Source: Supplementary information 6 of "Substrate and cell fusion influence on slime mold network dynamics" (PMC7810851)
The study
The authors place two slime mold cells of the same strain in one dish of plain, glucose or salt agar, photograph them for 48 h, and use automated image analysis to study their vein networks and any contact between the two cells.

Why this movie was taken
It is one of three sample videos, one per substrate, showing the time-lapse segmentation. The printed label says glucose, so this is the nutritive treatment (1% agar with 100 mM glucose). Two circular cells, 13 mm across at the start, sit on opposite sides of a 90 mm petri dish; the area outside the dish is masked. There is no fluorescent marker: these are colour photographs lit from below with an overlay. In the paper's overlay, green marks broad regions kept after erosion and dilation (labelled pseudopods by the program) and red marks the topological skeleton. Whether the yellow is natural colour or overlay is not stated. Photographs were taken every minute; the printed clock runs from 0.0167 to 35.7 h, so movie frames are about 20 min apart on average.

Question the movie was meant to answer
How do the two cells and their networks change over time on glucose agar, and what happens if they meet?

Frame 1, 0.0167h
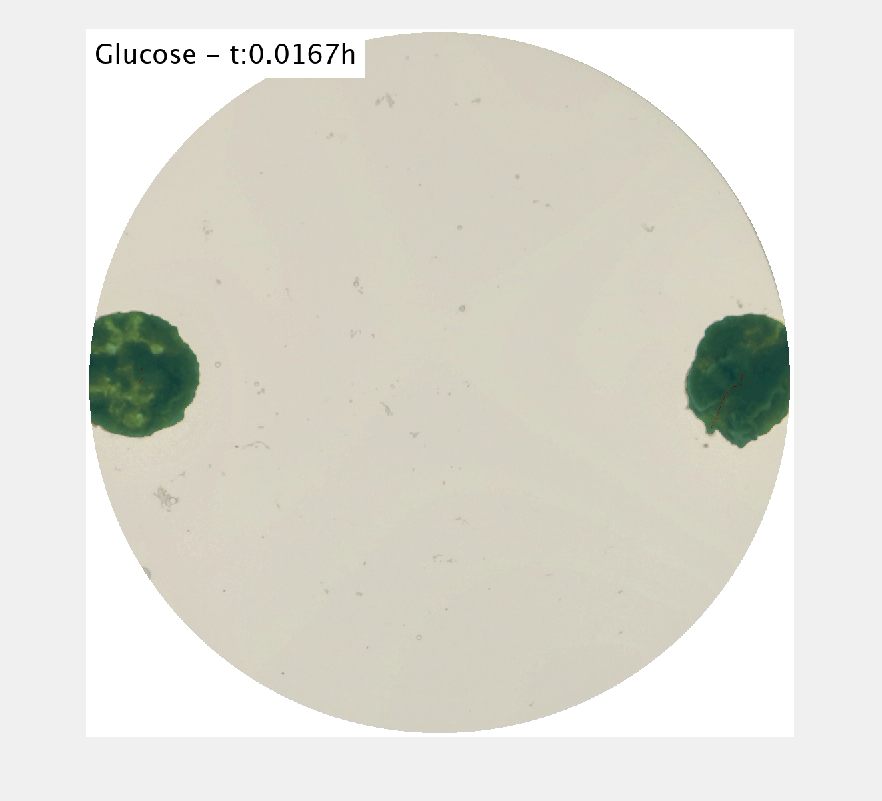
Each of the two discs carries a single giant Physarum plasmodium, a multinucleate cell whose many nuclei share one membrane and one cytoplasm. In Physarum generally, an outer layer of gel-like cytoplasm rich in actin and myosin contracts rhythmically, about every one to two minutes, and drives fluid cytoplasm back and forth through tubular veins. This streaming carries nutrients, organelles and signals, and pushes membrane outward where the cortex is soft, forming fan-shaped fronts. Veins that carry strong flow tend to thicken, while little-used ones are resorbed. The experiment asks how two cells of the same strain build and remodel such networks on glucose, a nutrient they can absorb directly from the agar, and whether they touch or fuse; cells of the same strain are often compatible for fusion.

One minute in, neither cell has visibly begun to explore. Both remain compact, thick pads with nearly smooth margins, and the glucose agar between them carries no fronts or veins. The segmentation assigns almost all of each body to its broad "pseudopod" class, which here probably reflects an opaque pad rather than active protrusion; the few skeleton lines inside do not establish a working network. The opacity may not all be cytoplasm: in a similar slime-mold exploration experiment the discs were set down still sitting on oat (PMC6817824). Both cells are probably still recovering from being cut and transferred.

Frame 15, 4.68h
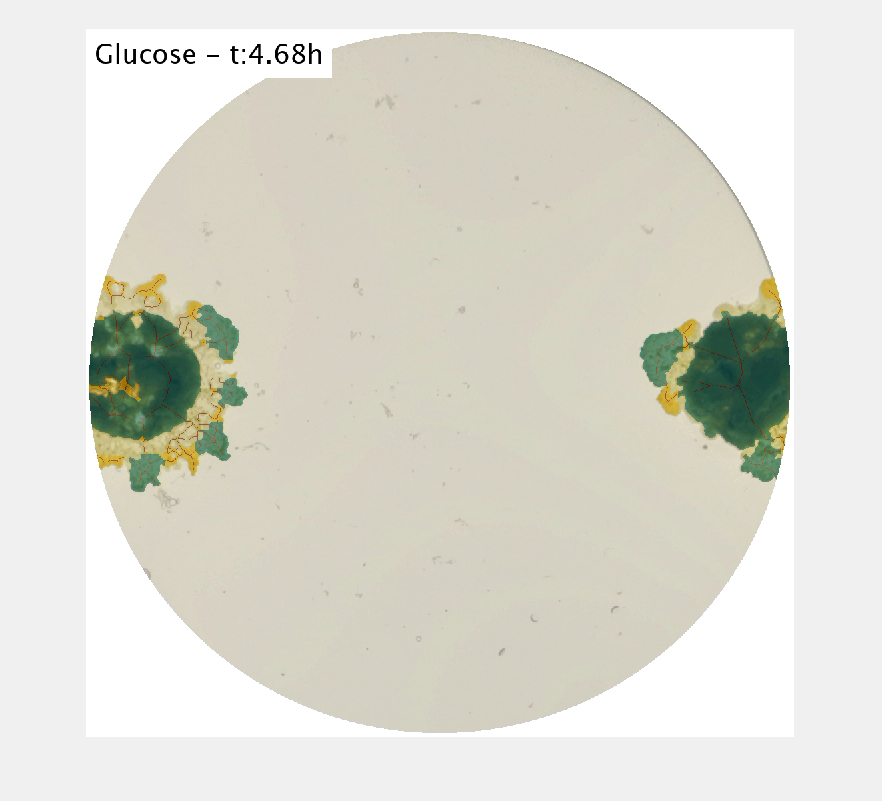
Both plasmodia have broken symmetry and started exploring, after a lag consistent with recovery from cutting and transfer. They barely change in the first hour; their margins roughen by about 1.7 h, small separate lobes stand out on the left cell by 2 h, and both cells have lobes by 2.35 h. Probably the cortex softens locally, so pressure from actomyosin contraction pushes cytoplasm through, and each lobe then keeps drawing flow. The left cell puts out lobes around nearly all its exposed margin. The right cell invests in fewer, with one larger lobe facing the dish centre, yet both reach only about 6 mm. With the cells still about 5 cm apart, this gives no evidence that they sense each other.

The original pads stay as opaque as before. Either most cytoplasm has not yet moved out, or much of the opacity is material carried over with the cell; the frames cannot separate these. Behind the fronts lies a paler zone, either thinly spread cytoplasm or slime left as lobes advance. Short branching strands cross it, perhaps the first veins, although the skeleton traced inside the opaque pads remains unreliable.

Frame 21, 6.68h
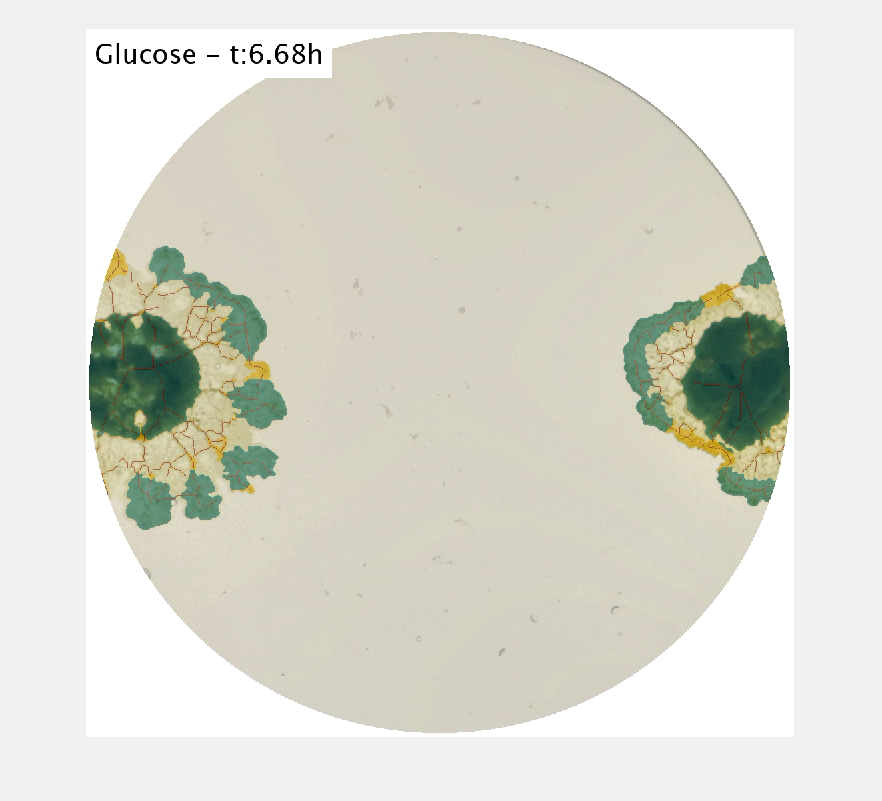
Both plasmodia are turning separate lobes into advancing fronts fed by a vein network. The left cell's leading lobes gain about 5 mm in two hours, while the right cell's inner front gains only about 2 mm. Neighbouring lobes now widen and join: the left cell forms a continuous arc on its upper inner side by 6.35 h, and the right cell builds a crescent facing the dish centre. The left cell's lower lobes stay separate, probably each fed by its own veins.

Behind the fronts, branching strands lengthen and link the pads to the lobes, supporting the earlier idea that they are first veins. Probably, flow carves channels through a thin cytoplasmic sheet while less-used areas between them drain, leaving slime; the pale zone could contain both. The pads barely change in outline or opacity. They may hold a reserve of cytoplasm that feeds the fronts, but nothing here reports pumping from them. The fronts remain over 4 cm apart, and the left cell's spread in several directions still suggests general exploration rather than attraction.

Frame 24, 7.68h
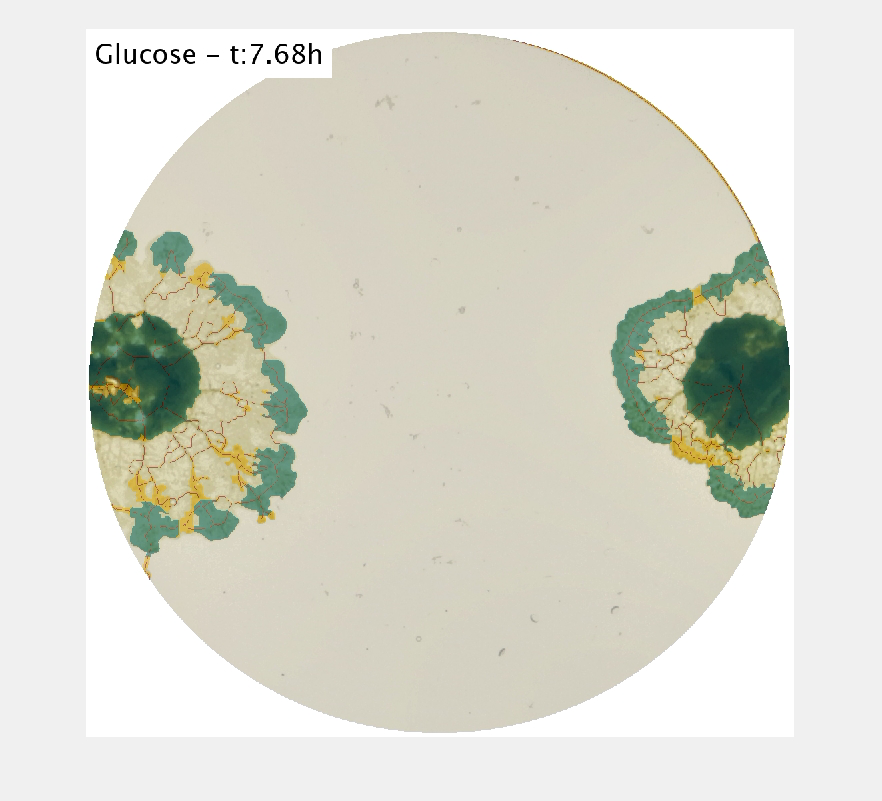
Both plasmodia are moving their fronts outward while converting the cytoplasm behind them into a transport network. Over the hour the left cell's leading lobe gains about 2.5 mm and the right cell's crescent about 1.5 mm, both fairly steadily. Each front stays a narrow band because its rear edge moves out as its tip advances. Probably the thin rear sheet breaks into channels that keep carrying flow, while the cytoplasm between them drains, so the pale, strand-crossed zone widens most in the left cell.

The left cell's lower lobes, separate until now, meet and partly join, and thick branching strands now converge on them, consistent with strong supply from the pad's direction. The right cell's crescent extends toward its upper lobe. The pads hold their outline and opacity while the fronts spread, so whether they are being drawn on as reservoirs cannot be told.

The line along the edge of the field has flickered on and off since about 2 h, far from either front, so it is a segmentation error rather than migration. With about 4 cm between fronts, there is still no contact.

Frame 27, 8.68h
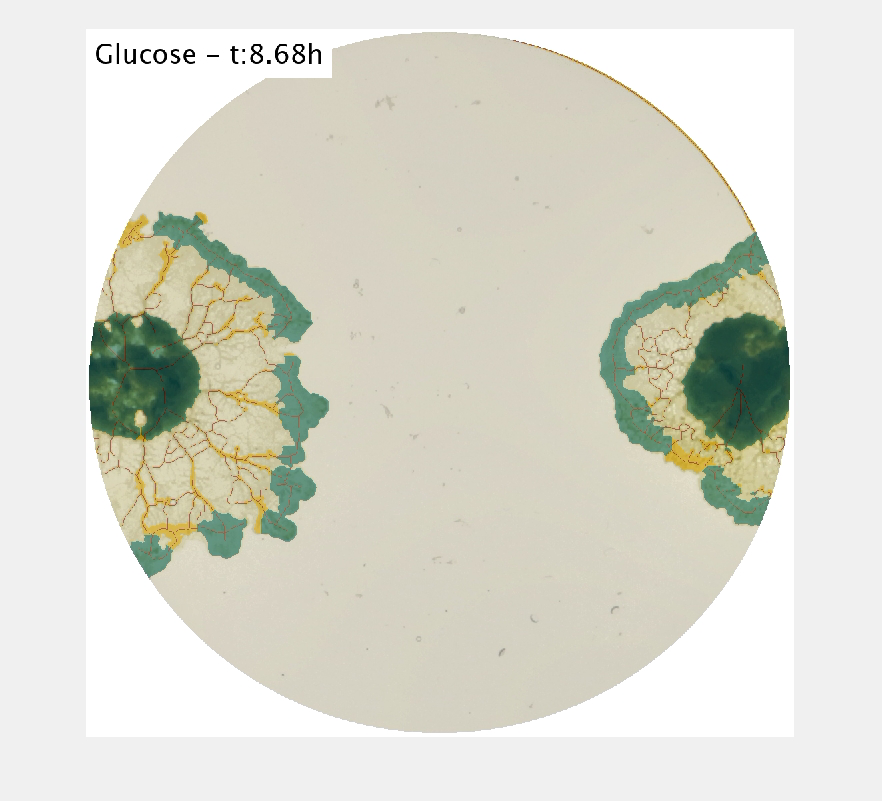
The left plasmodium is consolidating its transport network, concentrating flow into a few radial trunk veins that each supply part of the front. Short, broken strands have become longer, thicker trunks from pad to lobes, most clearly by 8.68 h, while a finer mesh persists nearer the pad. This fits the known feedback in which stronger flow widens a vein and draws still more flow. The notch between its upper arc and middle lobe lags and has few traced veins behind it, so poor supply may hold it back.

Neighbouring fronts keep merging within each cell: the left cell's upper lobes form one arc by 8.35 h, and the right cell's crescent joins its upper lobe by 8.02 h. The left cell's lower lobes are again distinct, so their earlier joining was incomplete or only temporary.

The leading lobe gains nearly 3 mm and the right crescent about 1.5 mm, close to their earlier rates. About 3.5 cm still separates the cells, and neither shows a turn or acceleration suggesting detection.

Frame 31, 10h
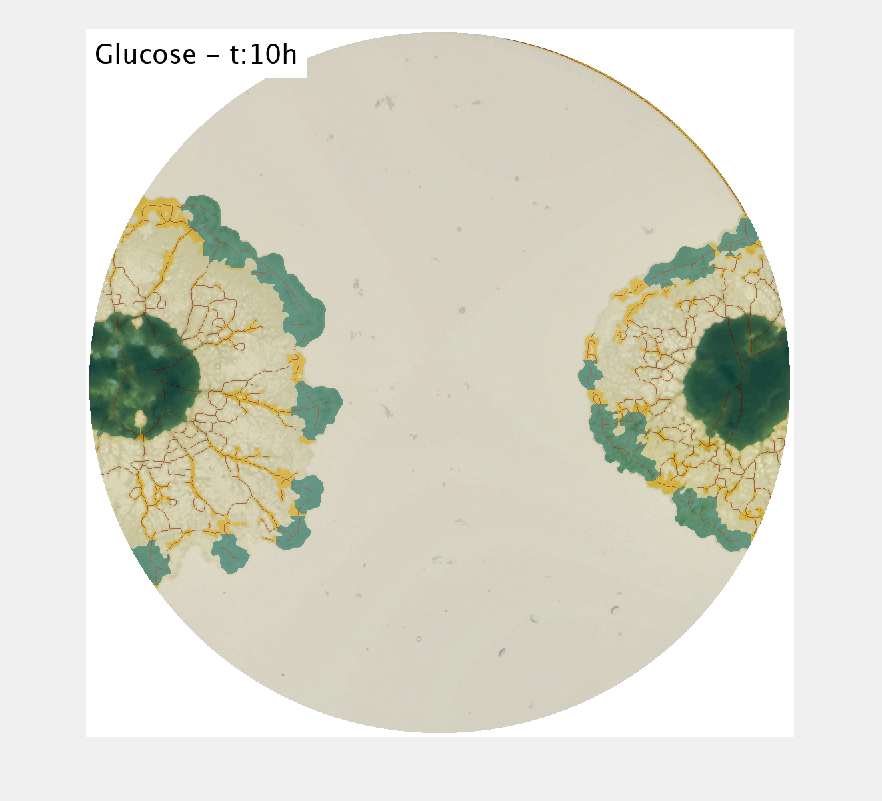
Both plasmodia are still expanding, but their fronts are becoming patchier as cytoplasm concentrates in certain sectors. The right cell keeps a nearly continuous crescent until 9.35 h. By 9.68 h its upper inner stretch has become pale, with only thin strands, while thicker cytoplasm remains on either side. The outer margin there does not retreat, so this looks like local thinning or drainage rather than withdrawal. Flow is probably being redirected toward better-supplied sectors, and strands thicken between its pad and lower front. The segmentation threshold may exaggerate the break.

The left cell's lower lobes narrow and separate further as they creep outward, leaving pale film or slime between them. Its leading lobe gains under 1 mm in the first hour, then about 1 mm in the last 20 minutes, so its advance is no longer steady. The right cell's inner tip gains nearly 3 mm overall. The pads keep their outline. About 3 cm still separates the cells, and the right cell's modest speed-up alone does not show detection.

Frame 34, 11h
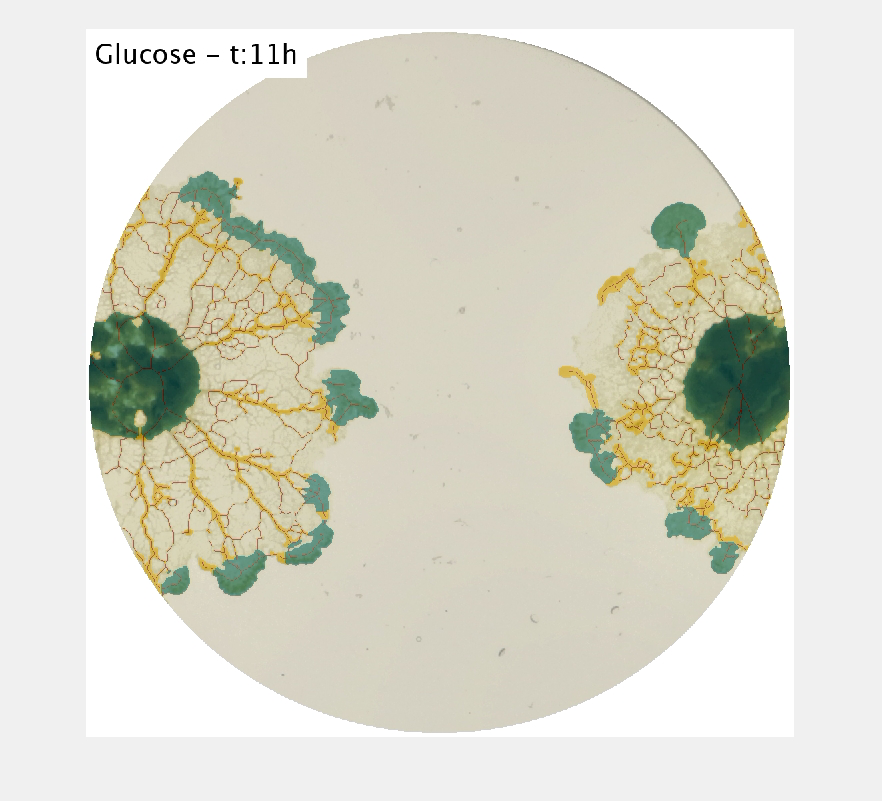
Both plasmodia are shifting from broad fronts to separate, well-fed outgrowths. In the right cell, a small upper remnant of the front breaks out by 10.7 h and becomes a rounded fan by 11 h, about 5 mm beyond the old margin. A short, thick strand joins it to the network while neighbouring sectors pale, so it is probably capturing their flow. Its inner tip narrows to a finger and gains about 2.5 mm.

The left cell's middle lobe advances about 1 mm in each of the first two 20-minute steps, then accelerates: by 11 h a rounded bulge has pushed out from its centre, for a net gain of about 4.5 mm. Its sides stay behind and strands gather at its base, so flow is probably focusing on this one point. The thin spurs traced ahead of the upper arc at 10.3 h and of this lobe at 10.7 h end on specks already lying on the agar, so they are tracing errors rather than probes.

Radial trunks remain clear in the left cell; the right keeps a denser mesh. The gap is now about 2.3 cm, but outgrowths also point away from the other cell, so attraction is not shown.

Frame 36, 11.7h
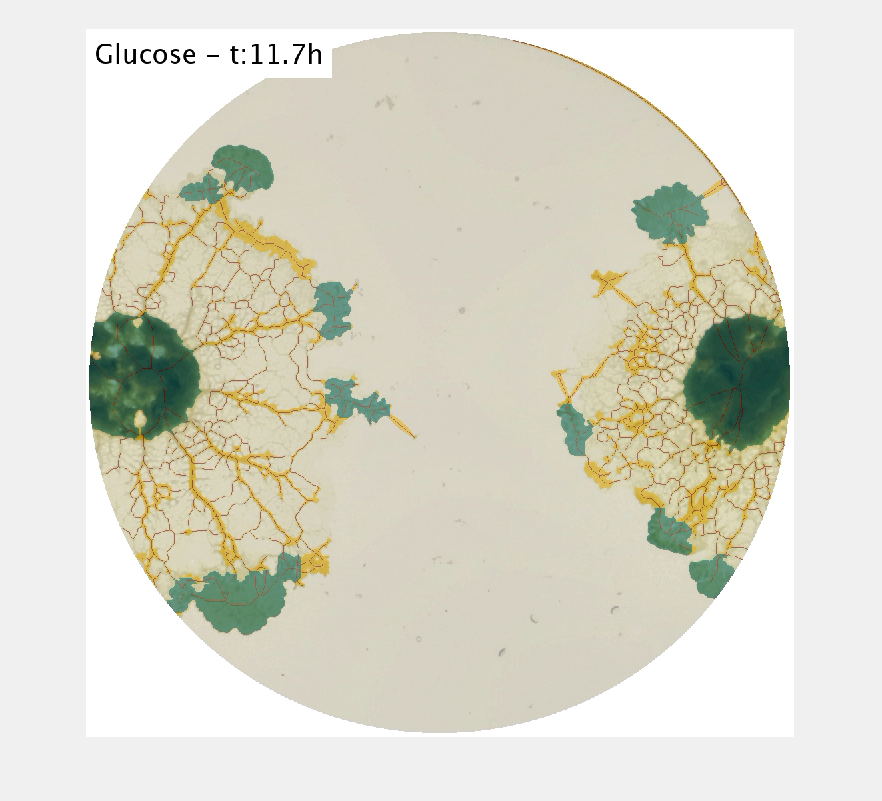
Both plasmodia are concentrating growth in a few well-supplied fans while neighbouring fronts drain. In the left cell, the largest lower lobe advances about 5 mm and joins its neighbours by 11.7 h, and the trunk vein entering it thickens. Meanwhile the lobe on its inner side is reduced to strands by 11.3 h, so its cytoplasm has probably been drawn back into the network and redirected. The upper arc shows the same trade: a small nub at its edge swells into a dense fan, while the adjoining front shrinks to a narrow band.

The right cell's upper fan widens mostly by 11.3 h, then slows, pales and frays at its edge, as if cytoplasm is spreading thinly; its feeding vein grows longer.

The middle lobe of the left cell narrows, gains about 1.5 mm by 11.3 h and then stops. The straight spur drawn ahead of it at 11.7 h ends on a speck on the agar and is a tracing error. At about 2 cm apart, the cells have not met, and the strongest growth still points elsewhere.

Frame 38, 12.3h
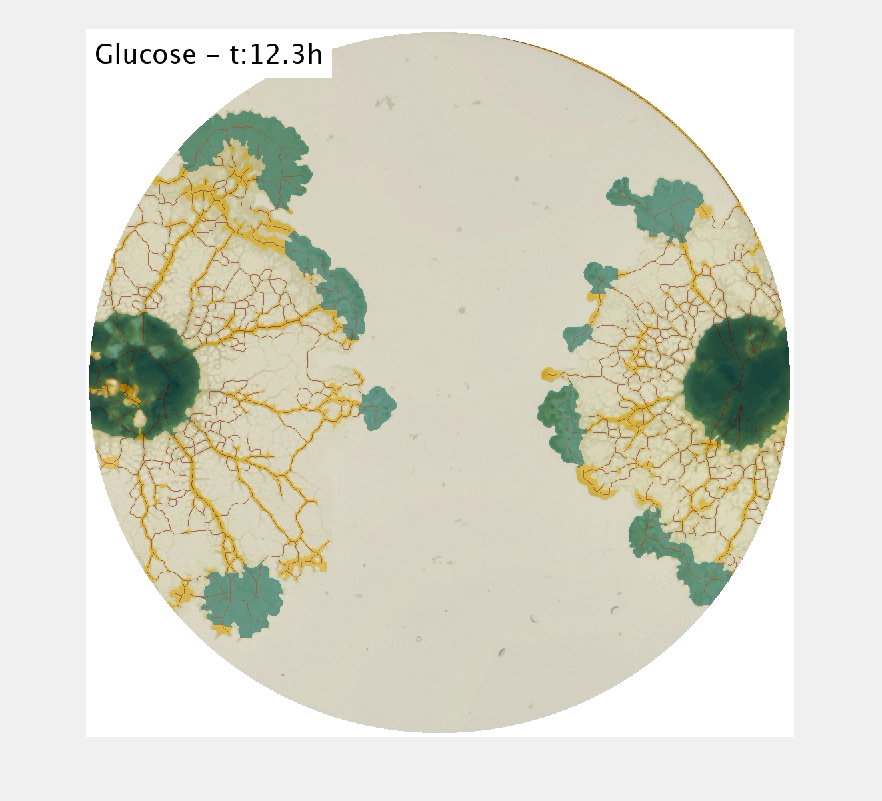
Both plasmodia keep shifting cytoplasm between competing outgrowths, and the lead passes to the left cell's upper fan. It roughly doubles in width and advances about 4.5 mm, faster in the first 20 minutes; its smooth edge then becomes scalloped as it slows. Veins appear in the thinning area behind it, probably as flow carves channels. Meanwhile the large lower lobe pales, frays and almost stops, and its side lobes shrink to strands, so its supply has probably fallen.

The left cell's middle lobe drains at the rear and gathers into a small fan fed by converging veins, gaining about 1 mm.

The right cell's inner front gains about 2 mm, mostly after 12 h, while small tufts swell along its pale upper margin and its lower fans join, suggesting that drained sectors can be refilled. About 1.8 cm still separates the cells.

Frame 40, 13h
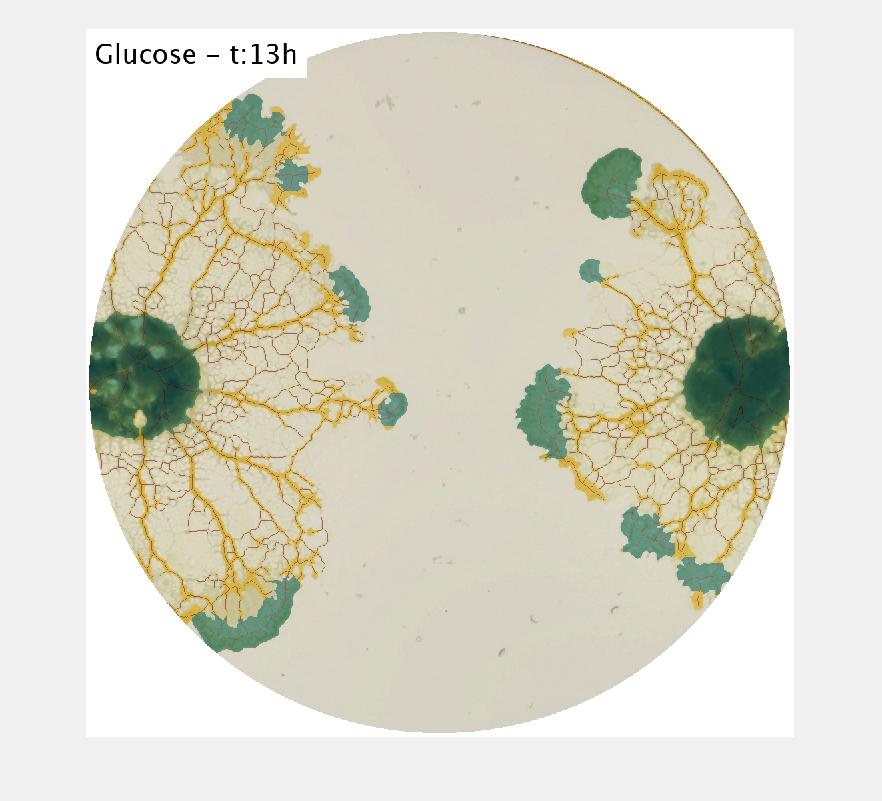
Leadership swaps again in both plasmodia as the fans with the most cytoplasm thin out. The left cell's upper fan frays by 12.7 h and then breaks into small patches and spiky remnants behind a margin only about 2 mm further out, while veins spread through the pale area it leaves. In the right cell, a small side bud on the upper fan thickens by 12.7 h and swells into a smooth fan about 9 mm long. Its parent drains to strands and a thin rim, so the bud has probably captured the parent's supply through the thickening vein between them.

The left cell's fading lower fan recovers, re-forming as a dense crescent that gains about 2 mm, so stalled sectors can be resupplied. The right cell's upper tufts mostly shrink, so their refilling was brief.

The left cell's middle fan creeps forward about 1.5 mm but shrinks, while the right inner front gains about 2.5 mm steadily. About 1.4 cm separates them, with no sign of contact or acceleration toward each other.

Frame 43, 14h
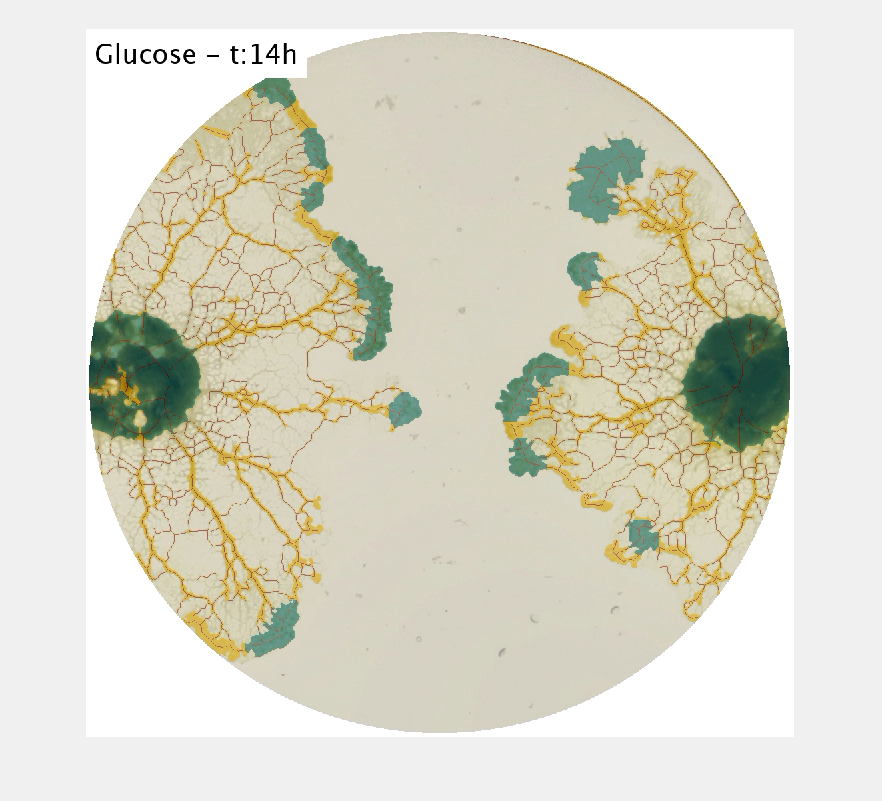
The left plasmodium is refilling its drained upper margin. Its upper fan is still frayed at 13.3 h, but by 13.7 h a thin cytoplasmic rim reconnects the remnants and links them to the arc below. That arc's fan then roughly doubles in width while advancing about 3 mm at a steady pace. Probably pressure along the trunks now favours this sector: the lower crescent shrinks to one patch and a thin band, and the mesh beside the middle fan's trunk fades, consistent with pruning of little-used veins. The middle fan gains nearly 2 mm, then almost stops.

In the right cell, the upper fan enlarges by 13.3 h, then pales and frays like its predecessors, and the lower fans shrink to small remnants. Its inner front barely moves until 13.3 h, then gains about 2.5 mm as it thins behind and its neighbouring margin swells.

The gap is now just under 1 cm, but it is closing at about the earlier rate, so mutual detection remains unsupported.

